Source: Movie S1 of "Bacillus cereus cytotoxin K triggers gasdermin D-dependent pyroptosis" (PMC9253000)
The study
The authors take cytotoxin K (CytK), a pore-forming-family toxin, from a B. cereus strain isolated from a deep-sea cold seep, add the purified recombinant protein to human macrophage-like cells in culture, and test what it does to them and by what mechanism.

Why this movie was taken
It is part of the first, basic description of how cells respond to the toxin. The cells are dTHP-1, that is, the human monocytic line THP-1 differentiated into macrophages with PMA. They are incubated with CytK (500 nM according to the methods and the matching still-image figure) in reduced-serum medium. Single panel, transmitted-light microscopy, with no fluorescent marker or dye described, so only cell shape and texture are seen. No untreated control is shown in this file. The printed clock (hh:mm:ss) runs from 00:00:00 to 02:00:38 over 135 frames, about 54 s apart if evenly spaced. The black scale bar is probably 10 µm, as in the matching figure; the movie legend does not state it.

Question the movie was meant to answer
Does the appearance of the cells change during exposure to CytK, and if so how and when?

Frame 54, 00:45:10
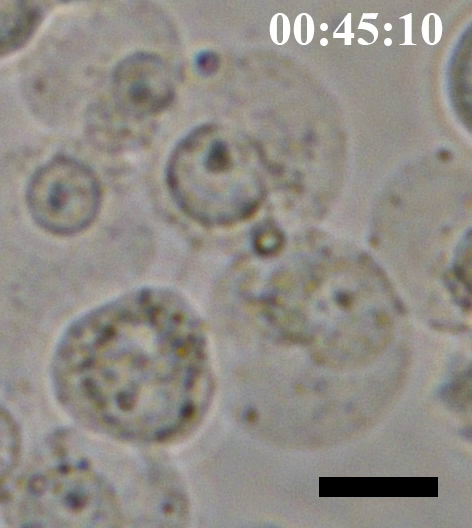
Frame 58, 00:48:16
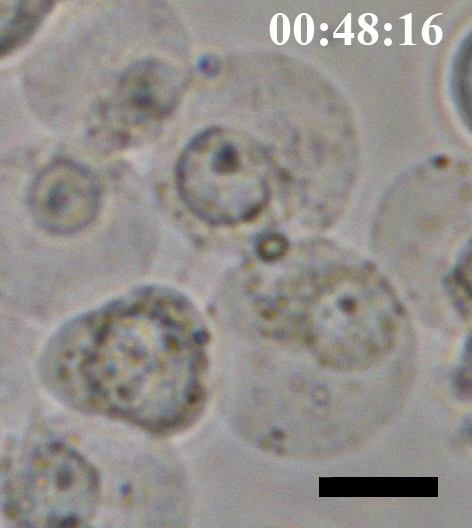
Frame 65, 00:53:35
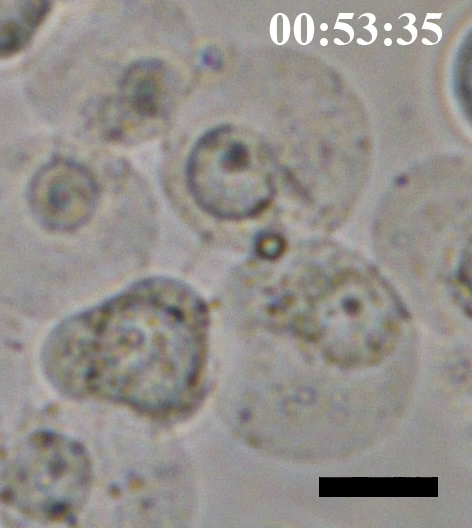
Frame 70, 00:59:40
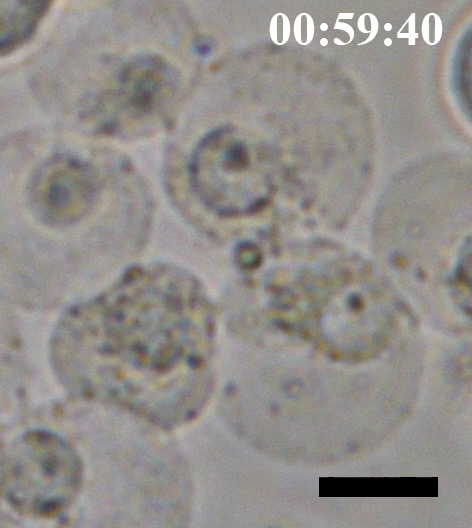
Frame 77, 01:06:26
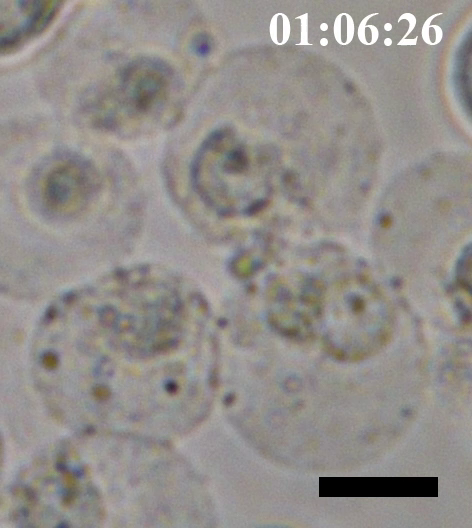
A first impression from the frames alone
The last cell dies by a different route: ten minutes of contractile, multi-lobed shape while still dense, then sudden ballooning. Seen: no other cell shows this sequence. A lobe and concave flanks appear from about 46 to 48 min, the shape persists without paling, lobes appear at several corners around a dark-ringed round body at 57:55, then the rim fades and the cell is smooth and clear by 61 to 62 min. Inference: contraction or volume loss before lysis could reflect potassium loss, Rho-driven contractility, a caspase-driven programme, or signals from dead neighbours. The earlier cells may have failed mainly by direct osmotic swelling, so two pathways could coexist in one field.

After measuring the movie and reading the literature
Last cell shrinks and lobes before ballooning
One cell, the last to die in a toxin-treated cluster, becomes three-cornered among its swollen dead neighbours and shrinks by about a fifth in outline before bursting into the same pale balloon as the others, which does not show a separate way of dying.

What cannot be tested comes first. The movie has no reporter, inhibitor or untreated control, so it cannot separate death pathways, and the claim of two routes rests on the shape of one cell.

The shape itself is real. The last dense macrophage becomes three-cornered, stays dense for over ten minutes and then balloons. Its outline falls from 138 µm² at 45:10 to about 125 µm² at 51-54 min, then to 110 µm² at 57:55, before growing to about 26,700 px², some 187 µm². The slow first part is within the contour error; the late 12% step is firmer and appears with two contour methods. Focus and position were stable.

Of three cells measured, only this one shrank before ballooning; the left and right cells held or slightly gained area. Four other cells were not measured. Two features offered as signs of another route are shared. The dark-ringed body is the rounded nucleus, seen in the left, centre and top cells as they fail, and Fig. 5B shows round nuclei after toxin. The right-hand cell, still dense, is indented beside its own ballooned neighbour.

Crowding is the simplest account of the outline, at about even odds. The right and bottom neighbours balloon at about 40-45 min, joining the left one, and the three flat sides face these ghosts. Several measurements go against it. The cell stayed roundish for 6-8 min beside the left ghost; its right flank hardly moved although the right ghost was expanding; and the flank that moved most is separated from visible ghost texture by a bright gap. Crowding also does not explain the late retraction of the left tip from open space. Contraction, rounding up, or loss of ions and water remain open, and a flat transmitted-light image cannot choose.

Published single macrophages swell before pyroptotic rupture (PMC6294780), so the sign here is unusual, in one cell. Shrinkage is known where gasdermin D is missing, but this cell neither blebs nor fragments. The paper's caspase-3 inhibitor has no effect and gasdermin D knockout nearly abolishes death; these are population data.

Fig. 1A prints the lobed shape at 45:40 and 50:19 without comment, and the text says only that cells round and lyse. The observation is partly confirmed, the two-route reading unsupported. What remains is a possible brief pre-rupture shrinkage, n = 1.

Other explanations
1. Active contraction (actomyosin or Rho): about 0.3 as main cause of the lobes, about 0.4 for the late step. For: fast tip retraction and area fall; flank receding with a gap. Against: no marker or inhibitor; sides match neighbours.
2. Volume loss from potassium efflux: about 0.3 as contributor to the shrinkage. For: K+ is lower at 25 min after CytK. Against: 2 of 3 measured cells did not shrink before ballooning; no ion imaging.
3. Separate caspase-3/apoptosis-like programme: about 0.05-0.1. For: apoptotic caspases can run inside pyroptotic macrophages. Against: no blebbing or fragmentation; ends in ballooning; caspase-3 inhibitor without effect on LDH and GSDMD knockout nearly abolishes it. Population data cannot exclude one odd cell.
4. Rounding up or partial detachment without volume loss: cannot be separated from 1 and 2 in a projected outline.
5. Focus, drift or splice artefact: under 0.05, though the clock gap hides part of the onset.
6. Signals from dead neighbours: cannot be told from crowding or late timing with one cell.

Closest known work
Nearest: PMC6294780 (passages opened). Single mouse macrophages in pyroptosis swell 30-50% before rupture and contract after lysis; nuclei round and condense around membrane loss. Same: rounded nucleus at failure, swelling. Differs: here, in one cell, outline area falls before ballooning. What is left as new is only that sign, n = 1.
PMC5682879 (passages opened): swelling follows GSDMD pores; GSDMD-deficient macrophages round, shrink and bleb. Differs: this cell does not bleb and does balloon.
PMC7408007 (passages opened): apoptotic caspases active in pyroptotic macrophages; shrunken form unmasked without GSDMD. Not tested here.
PMC6994697 (passages opened): label-free separation of lytic and apoptotic death; area decrease and rounding on the apoptotic side. Other cells and stimuli.
PMC10923922 (passages opened): B. cereus CLO swells THP-1 cells; prolonged exposure kills without caspase-1 or GSDMD. 
Searches for neighbour-deformed dying cells and pre-lysis shrinkage gave no direct match; they match titles and abstracts only.

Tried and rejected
Free radial contours jumped to the nucleus edge or into the bottom ghost on many frames (for example 42-47 and 58-67; 66, 68, 69); only frames where the drawn line follows the cell were used. Guided contours follow the last cell at frames 54-70, but slip inside the right cell from frame 50 and fail on the left cell after frame 45; those values were dropped. The left cell's circularity also fell (0.966 to 0.915, frames 38-44) before it ballooned; I read this as contour noise on its crowded side, but it is not proved. The ghost-contact kymograph was inconclusive. Defocus and drift were rejected. An earlier statement that the outline was round at 41:03 and changed by 45:10 was narrowed, because circularity does not show that step.

